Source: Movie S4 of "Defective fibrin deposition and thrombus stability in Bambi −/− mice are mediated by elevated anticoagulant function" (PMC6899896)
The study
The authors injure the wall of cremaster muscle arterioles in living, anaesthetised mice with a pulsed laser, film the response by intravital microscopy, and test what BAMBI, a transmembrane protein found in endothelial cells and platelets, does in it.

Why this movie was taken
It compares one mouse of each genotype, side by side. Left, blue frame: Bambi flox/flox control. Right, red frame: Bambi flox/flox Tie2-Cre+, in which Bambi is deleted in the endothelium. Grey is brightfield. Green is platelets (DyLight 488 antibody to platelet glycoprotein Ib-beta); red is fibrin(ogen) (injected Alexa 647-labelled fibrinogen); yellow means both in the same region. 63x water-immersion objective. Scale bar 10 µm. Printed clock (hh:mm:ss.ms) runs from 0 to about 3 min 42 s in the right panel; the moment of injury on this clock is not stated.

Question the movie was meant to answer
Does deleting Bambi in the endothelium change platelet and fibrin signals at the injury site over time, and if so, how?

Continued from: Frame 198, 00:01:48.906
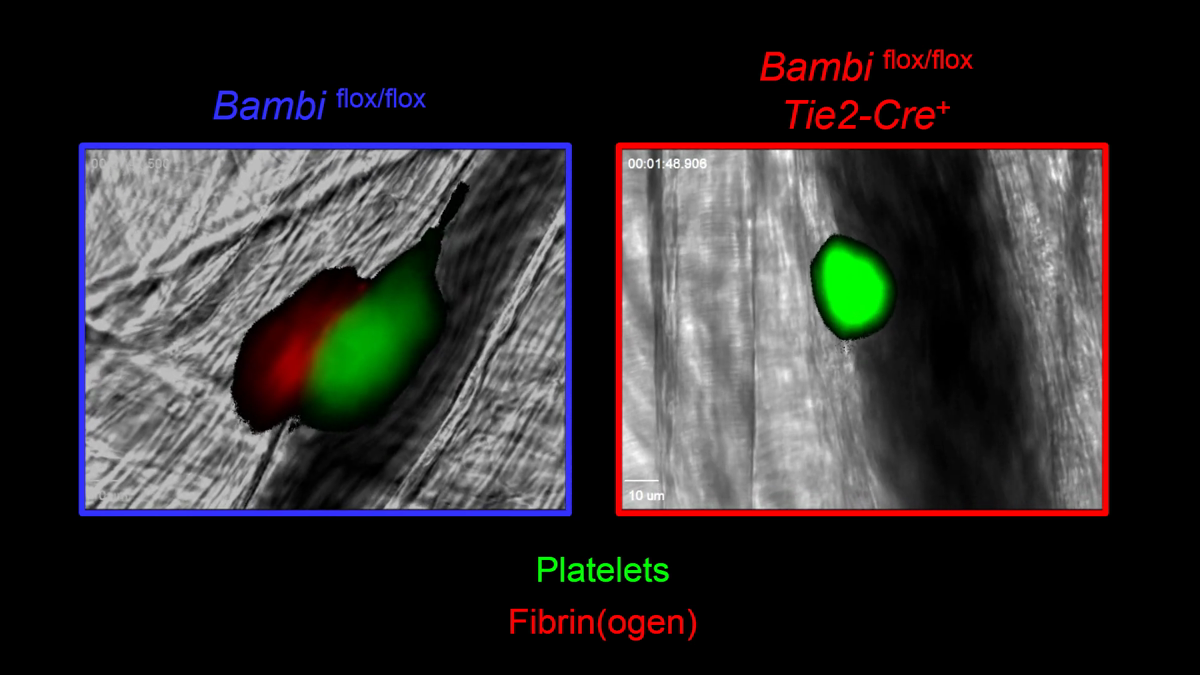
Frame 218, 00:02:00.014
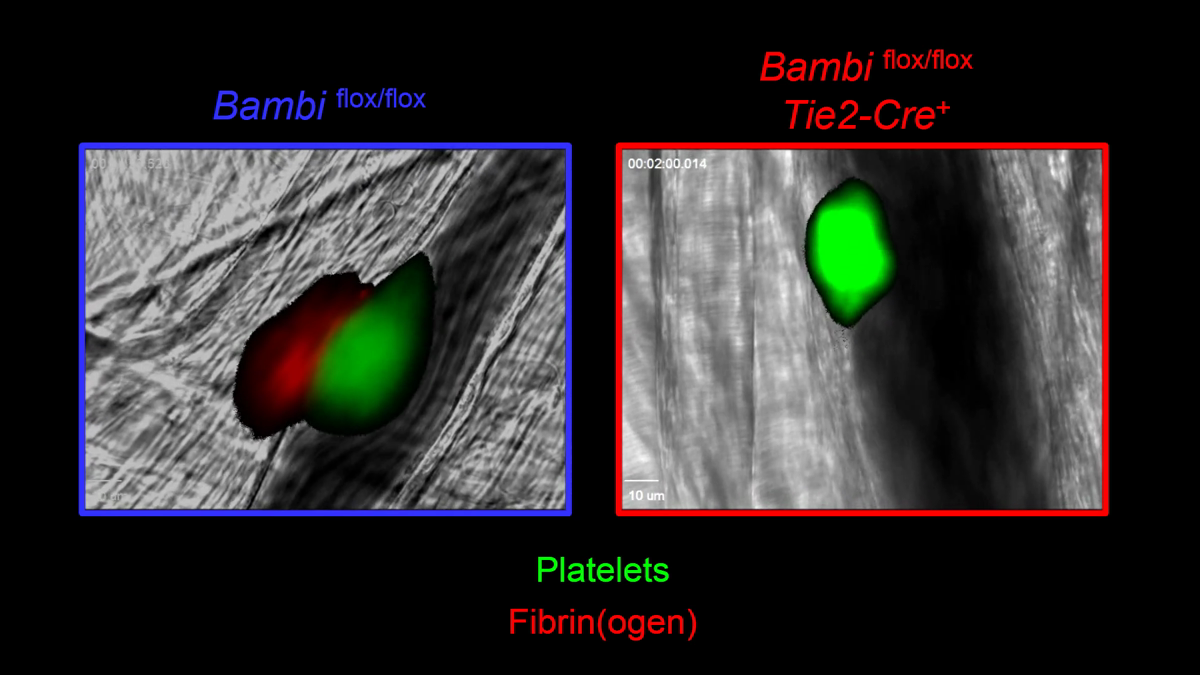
The platelet thrombus in the Bambi-deleted vessel keeps growing, but it is also being pulled along the wall. It enlarges gradually until about 116 seconds, then lengthens faster, from roughly 35 to 45 µm, and narrows slightly at the end. Its packed core shifts toward the advancing end, leaving a dimmer, tapering foot that hardly moves, while neighbouring muscle stays in place. This repeats the pattern that preceded the embolus, so flow is probably deforming a mass tethered at one end, with new platelets adding to the bulk. No visible break occurs.

This deposit still lacks detectable fibrin(ogen) about 70 seconds after it began. Weak fibrin anchoring could explain its mobility, but a shallower injury or stronger flow would do so too.

The control thrombus intermittently extends its thin tail, then loses it by about 114 seconds, probably by shedding or recoil of loose platelets. Its core and tissue-side fibrin(ogen) stay nearly unchanged, as expected of a stable, wall-anchored clot.

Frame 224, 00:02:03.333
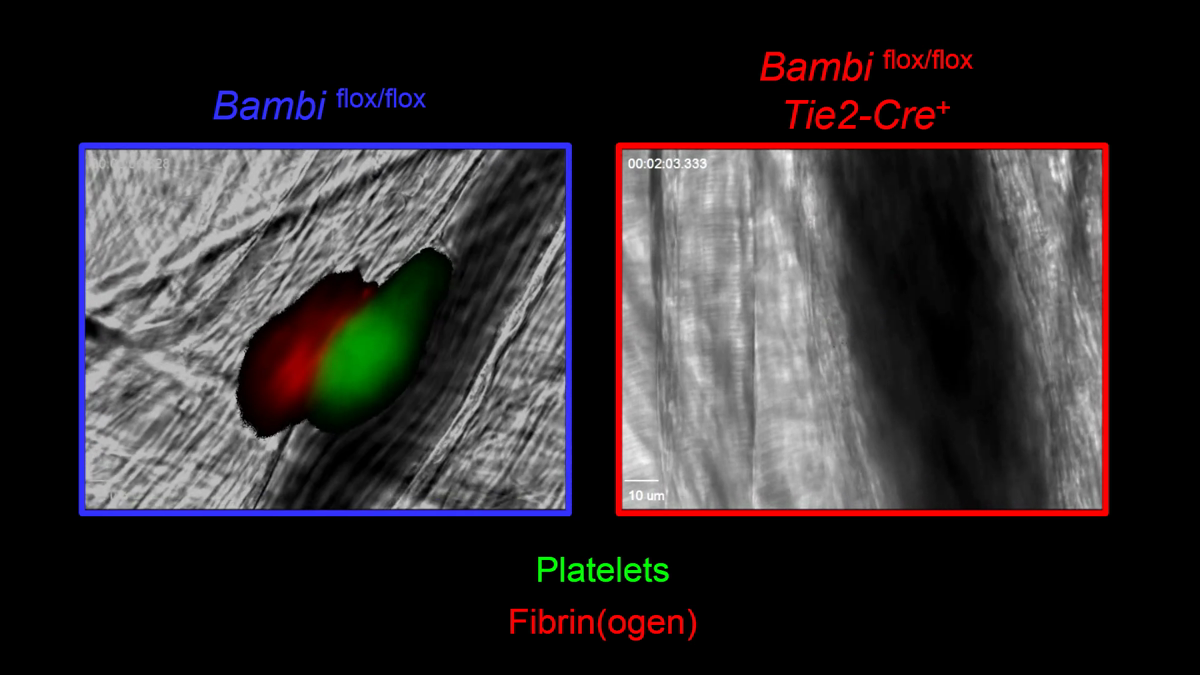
The Bambi-deleted vessel loses its whole thrombus. The deposit is still about 45 µm long near 121 seconds, and barely a second later no platelet signal remains at the wall, including the foot that had stayed put. Detachment is far more likely than dissolution or gradual shedding, because fibrinolysis or platelet disaggregation would hardly clear so large a mass this fast. The first embolus broke within the platelet mass. This time platelet-wall adhesion itself probably failed, as the regrown thrombus caught more drag. The muscle stays in similar focus, which argues against a focal shift, though a brief fluorescence dropout needs later frames to exclude.

No fibrin(ogen) is uncovered at the vacated wall, where no obvious lesion shows, so the deposit was not visibly fibrin-anchored. This fits weak coagulation without BAMBI, but a shallow injury remains possible.

The control sheds too: in the last second its platelet signal falls by about a fifth as the mass narrows and a dim tail extends, while its core and tissue-side fibrin(ogen) remain. The contrast is therefore in how much is lost, partial in the control and total in the deleted vessel, in one mouse each.

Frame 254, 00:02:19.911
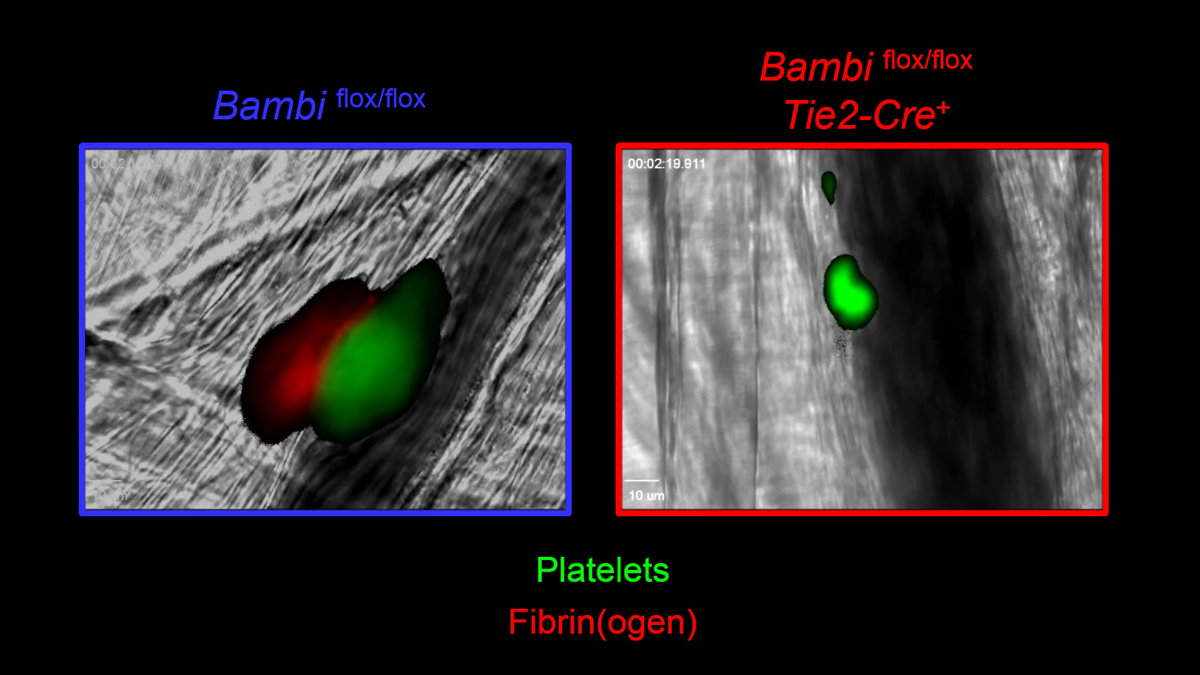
The Bambi-deleted vessel starts a third round of platelet recruitment at its wall. A speck appears about two seconds or more after the whole-clot loss and stays dim until about 131 seconds. It then brightens quickly and reaches roughly 23 by 16 µm, with a dense core bulging into the lumen. Regrowth from a speck confirms real detachment, because a fluorescence dropout would have restored the full mass at once. The wall evidently stays adhesive, probably through exposed matrix or von Willebrand factor, or a few platelets left below detection. A second, dim patch appears near 137 seconds about 30 µm farther along the same wall and enlarges to about 10 µm, perhaps a secondary deposit or a snagged aggregate.

From about 136 seconds, faint threshold-level grains gather on the wall just beside the deposit's anchored end, possibly the first fibrin(ogen) there, some 85 seconds after the first platelets that led to a lasting deposit. Platelet capture is therefore not what fails; clot retention, thrombin generation or injury depth may differ.

The control extends its platelet tail, then loses it near 131 seconds as small fragments separate, supporting tip shedding, and a broader tip re-forms. Its core and tissue-side fibrin(ogen) hold.

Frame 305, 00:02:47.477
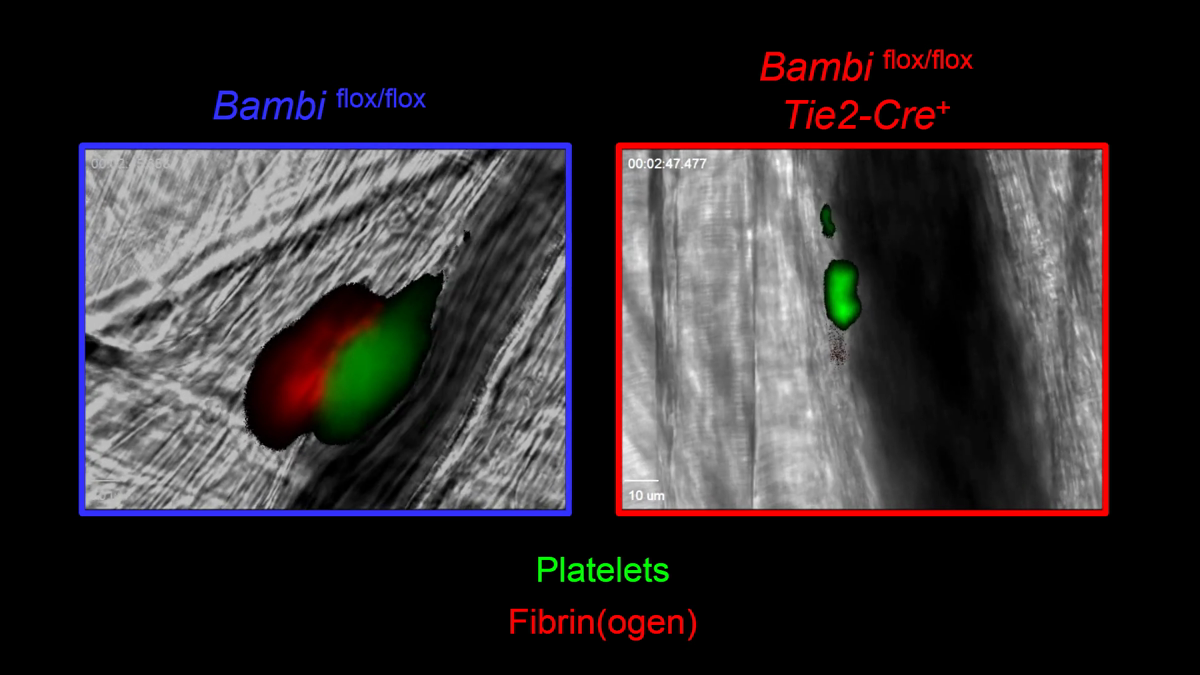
The Bambi-deleted vessel loses its third large platelet mass and starts a fourth. The deposit grows steadily to about 36 by 24 µm by 158 seconds. In the next second its bulk shifts about 14 µm along the wall, trailing a thin foot, and a second later it is gone. A dim segment about 8 to 12 µm long remains where the foot lay, with a small fragment just beyond it. The foot is thus very probably a surviving remnant, and this embolus, like the first, was drawn out by flow until a thin tether broke. The segment then brightens and lengthens to about 20 µm, so the wall keeps capturing platelets. The earlier patch farther along has gone by 149 seconds.

Fibrin(ogen) now becomes recognisable beside the deposit's anchored end, from about 145 seconds, roughly 95 seconds after the first platelets of the lasting deposit against 25 in the control. The spot stays only 3 to 5 µm long, fluctuates and ends faint and grainy. It stays put when the mass leaves, so it is probably wall-bound, but barely overlaps the platelets and evidently does not secure them. Coagulation looks weak and late rather than absent, though injury depth remains a confounder.

The control twice loses a fifth to a quarter of its platelet signal in one step, near 146 and 167 seconds, regaining part in between, while its fibrin(ogen) holds.

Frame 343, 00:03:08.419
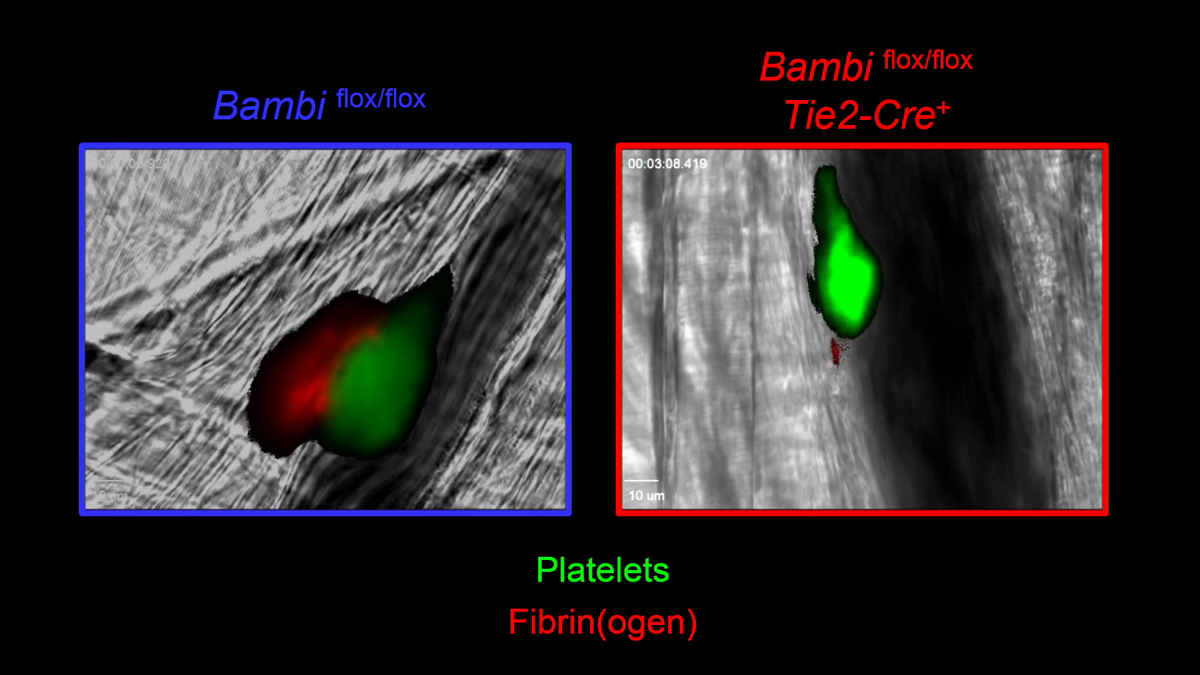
The Bambi-deleted vessel regrows its largest deposit since the whole-clot loss by length, without a visible break. The platelet mass lengthens from about 20 to 50 µm and doubles in width to roughly 20 µm. The nearby patch disappears within about three seconds, either swept away or absorbed. Unlike before the earlier emboli, the dense core stays near the anchored end, which even spreads a few micrometres toward the fibrin(ogen) spot. The other end draws out into a dim tail, probably loose platelets pulled by flow.

The fibrin(ogen) grains become a brighter, compact streak about 7 µm long that stays put, so thrombin probably still acts at the wall. It remains tiny and barely overlaps platelets 138 seconds after the first platelets of the lasting deposit, supporting late, weak coagulation. Better anchoring this time is possible but unproven, and injury depth still confounds.

The control's fibrin(ogen) holds, while its platelet mass regains about a fifth of its area and its tail fluctuates, consistent with renewed recruitment and tip shedding over a stable core.

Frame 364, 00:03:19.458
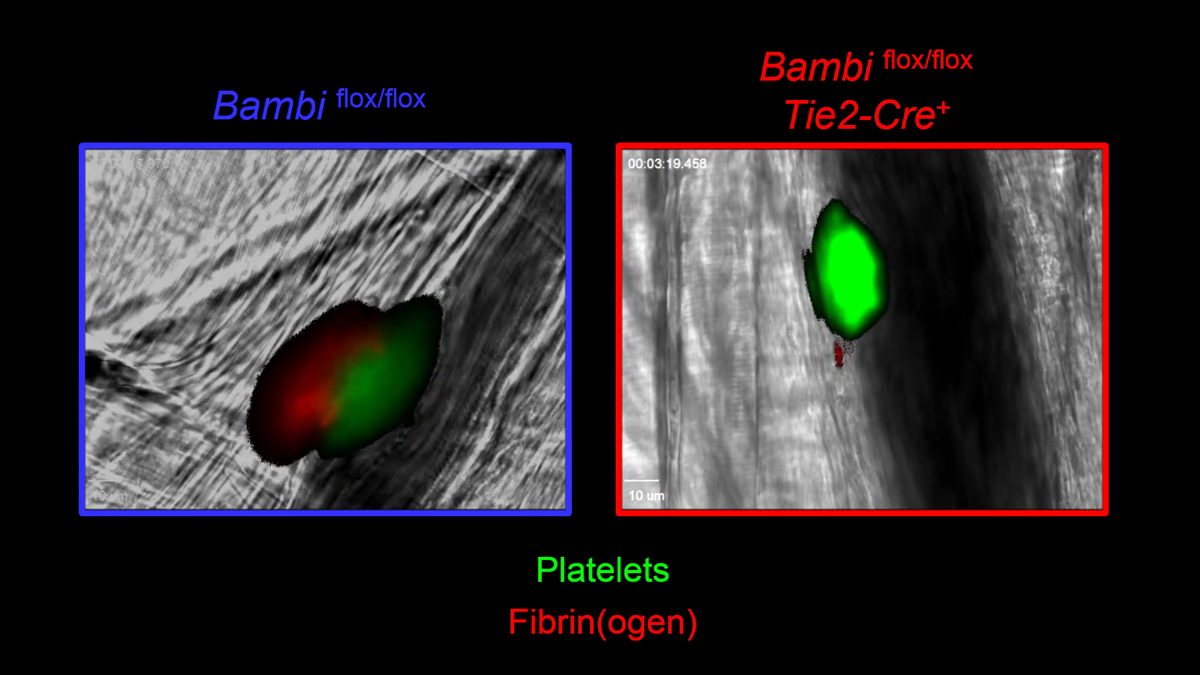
The Bambi-deleted vessel trims its thrombus without losing the body. The dim tail thins and disappears within about three seconds, shortening the deposit from roughly 50 to 40 µm. Flow has probably stripped loosely bound outer platelets, though recoil could contribute. The rest then widens slightly to about 25 µm and its dense core enlarges, so the wall-held mass still gains or packs platelets. Its anchored end stays beside the fibrin(ogen) streak. That streak neither spreads nor clearly brightens, so late fibrin formation appears to have stalled while staying small, about 149 seconds after the first lasting deposit. The retained core fits firmer anchoring this time, but earlier masses also held before breaking.

The control's platelet mass becomes smaller: its tip blunts, its lumen-side edge grows uneven, and the lower lumen-side lobe disappears in the last two seconds, consistent with further shedding. Its fibrin(ogen) keeps its extent but dims slightly; because the surrounding tissue changes focus too, this is not good evidence for fibrinolysis.

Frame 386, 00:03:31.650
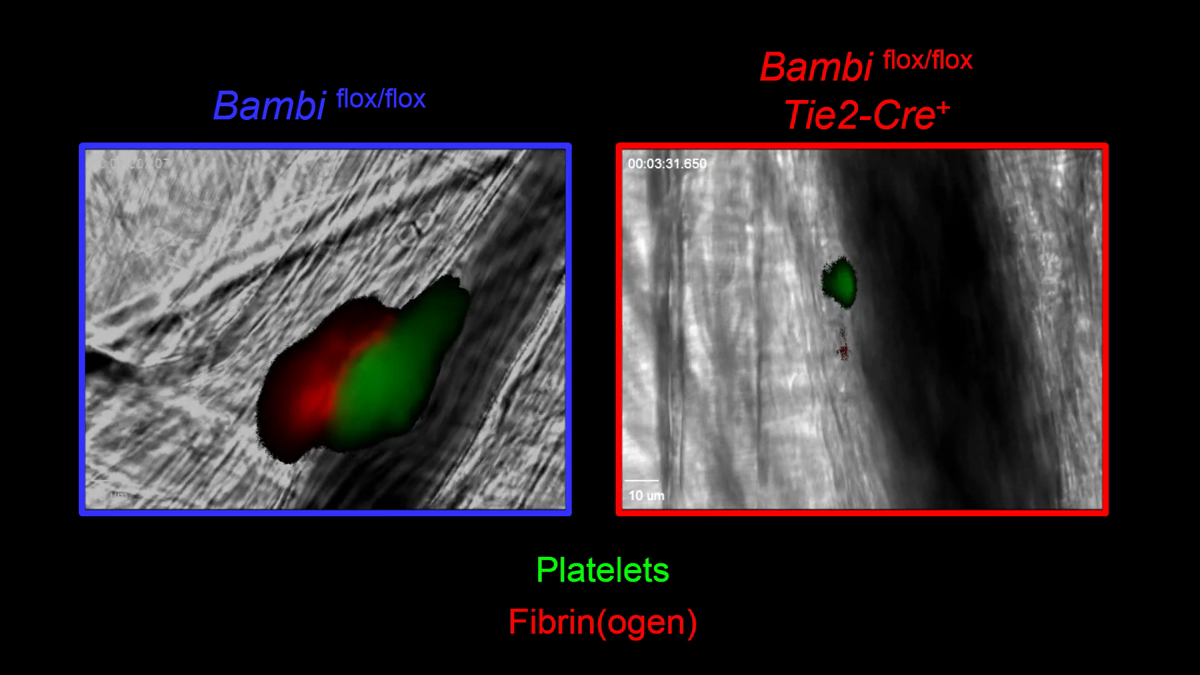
The Bambi-deleted vessel embolises again, losing nearly all of its fourth large platelet mass. The mass first grows to about 45 by 27 µm. By 205 seconds it has slid roughly 8 µm along the wall, opening a gap from the stationary fibrin(ogen) streak; a second later it has moved farther and tapers to a tail, and by 207 only a dim patch some 10 to 15 µm long remains. Slippage before loss suggests that wall attachment was yielding to flow drag, which weakens the earlier suggestion of firmer anchoring. The patch sits where the shifted mass had its tail, so it is probably a remnant, although rapid new adhesion is possible. It more than triples in area by about 210 seconds, then drops by about a third in the last second, perhaps through shedding or a brief defocus.

The fibrin(ogen) streak outlasts the clot, so it evidently did not tether the platelets; it then becomes fainter and grainier, through some loss or defocus.

The control retains its clot and draws out a new platelet tip. Its fibrin(ogen) brightens as tissue focus changes, supporting an optical cause for the earlier dimming. Retention remains the clearest contrast, with injury depth unresolved.

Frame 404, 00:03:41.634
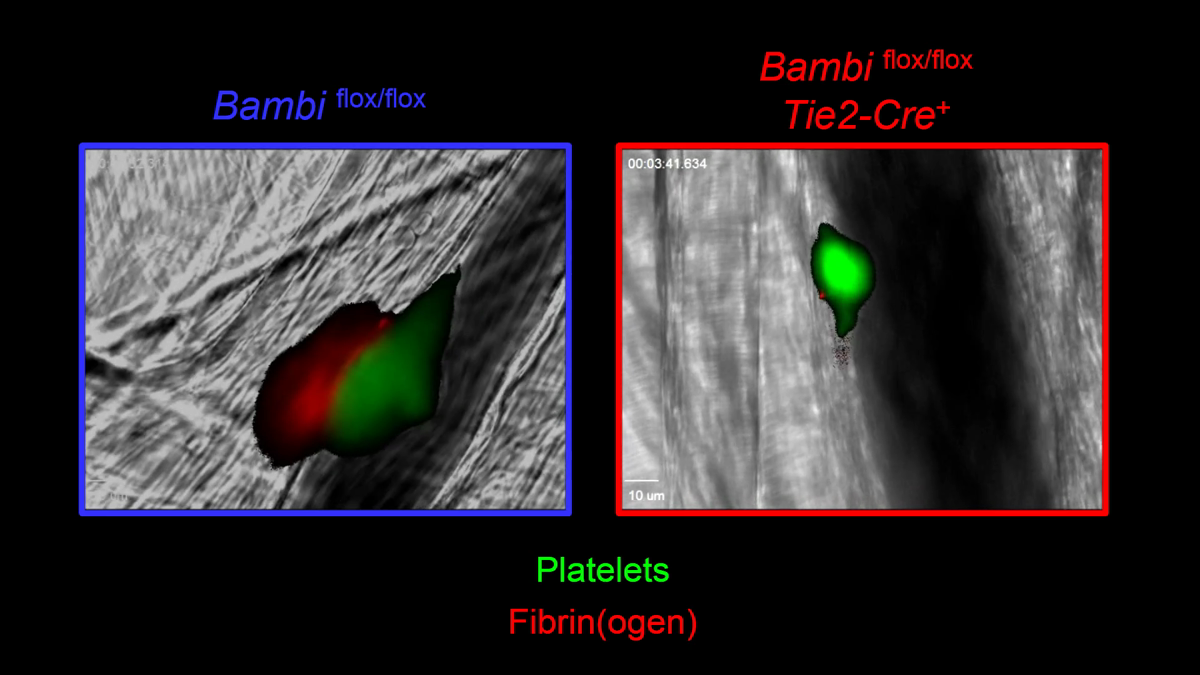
The Bambi-deleted vessel begins a fifth round of platelet recruitment. Within about a second the dim patch brightens sharply and lengthens to about 22 µm, then grows more slowly to about 33 by 19 µm around a dense, saturated core. After 216 seconds a narrow platelet foot extends back along the wall to the faint fibrin(ogen) grains left by the old streak, so platelets are probably re-covering the stretch vacated when the previous mass slid.

A second fibrin(ogen) spot, no more than about 4 µm long, appears at the new clot's tissue-side edge and persists without growing, suggesting that local thrombin formation is still weak about 171 seconds after the first platelets of the lasting deposit.

The control's picture stops changing about eight seconds before the end, so its last usable state, near 214 seconds, has a platelet core, a pointed tip and broad fibrin(ogen); nothing later can be read from it.

In this pair, the Bambi-deleted vessel keeps recapturing platelets once it starts but forms little, late fibrin(ogen) and repeatedly embolises. That fits endothelial BAMBI supporting coagulation and clot stability, though a weaker injury, suggested by the missing lesion and slow first capture, or recombination in platelets could also contribute.

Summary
A healthy arteriolar endothelium keeps blood fluid; injury exposes adhesive and probably tissue factor-bearing surfaces, so platelets accumulate and thrombin makes fibrin, while flow strips weakly held material.

Neither vessel has a lasting clot at first. The control wall shows an apparent laser lesion at about 18 s, followed by platelets within two seconds. Fibrin(ogen) is clear by about 45 s, roughly 25 s after them, and spreads along the clot's tissue side. After a peak near 60 s the platelet mass loses material in steps (near 84-88, 107, 123, 146, 167 and 198 s) with partial regrowth, ending at about 40% of its peak platelet signal, but core and fibrin(ogen) persist to about 214 s, when its picture freezes.

The Bambi-deleted wall was probably lasered between 14 and 20 s, judging from two pauses in its clock, but shows no lesion. A passing patch comes at 33-37 s and a deposit starts near 50 s, lasting from 54. It grows to about 50 µm long, then repeatedly breaks away: most by 91 s, all of it by about 122 s, nearly all near 159 s, and nearly all near 207 s. Platelets return each time. Fibrin(ogen) becomes recognisable only around 145 s and stays tiny.

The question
Partly. In this pair, deleting Bambi goes with a much smaller, later fibrin(ogen) signal (about 95 s after the first platelets of the lasting deposit, against 25 s) and an unstable platelet signal that rises and collapses. The control sheds as well, but only partly. Platelet capture starts late in the deleted vessel but is not abolished. At 1:48.906 the control has broad fibrin(ogen) while the deleted vessel has bright platelets alone; 2:47.477 shows a platelet segment after a loss, with only faint fibrin(ogen) grains; near 3:34 the contrast persists. The companion pair with global deletion (Movie S2) agrees: broad fibrin(ogen) in the wild type, none detected in the knockout frames sampled, whose platelets dwindle. Causation is unproven by this movie: one mouse per genotype, inferred injury times, no visible lesion in the deleted vessel, so possibly a weaker injury, and possible Cre recombination in platelets.

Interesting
First, control fibrin(ogen) lies mostly tissue-side of the platelets, with a narrow overlap. Fibrinogen may leak outward and clot near tissue factor while flow dilutes thrombin in the lumen. The segregation looks clear in this plane; its cause is uncertain. Confocal stacks with a fibrin-specific antibody, tissue factor staining and a leak tracer would test it.

Second, the deleted vessel loses its clot every 30 to 50 s, each time after the mass stretches or slides along the wall, usually trailing a thin neck or foot. Growth may raise drag until cohesion or attachment fails. The pattern is clear, the mechanism moderately likely. Measuring flow and clot size in many injuries, or varying shear in a chamber, would test it.

Third, the small fibrin(ogen) streak stays put when the third and fourth masses leave, so this fibrin(ogen) probably did not anchor those platelets. I am fairly confident of the uncoupling, less of its cause. Von Willebrand factor and collagen imaging, GPIb or αIIbβ3 blockade, and matched injuries with local thrombin could identify the real tether.

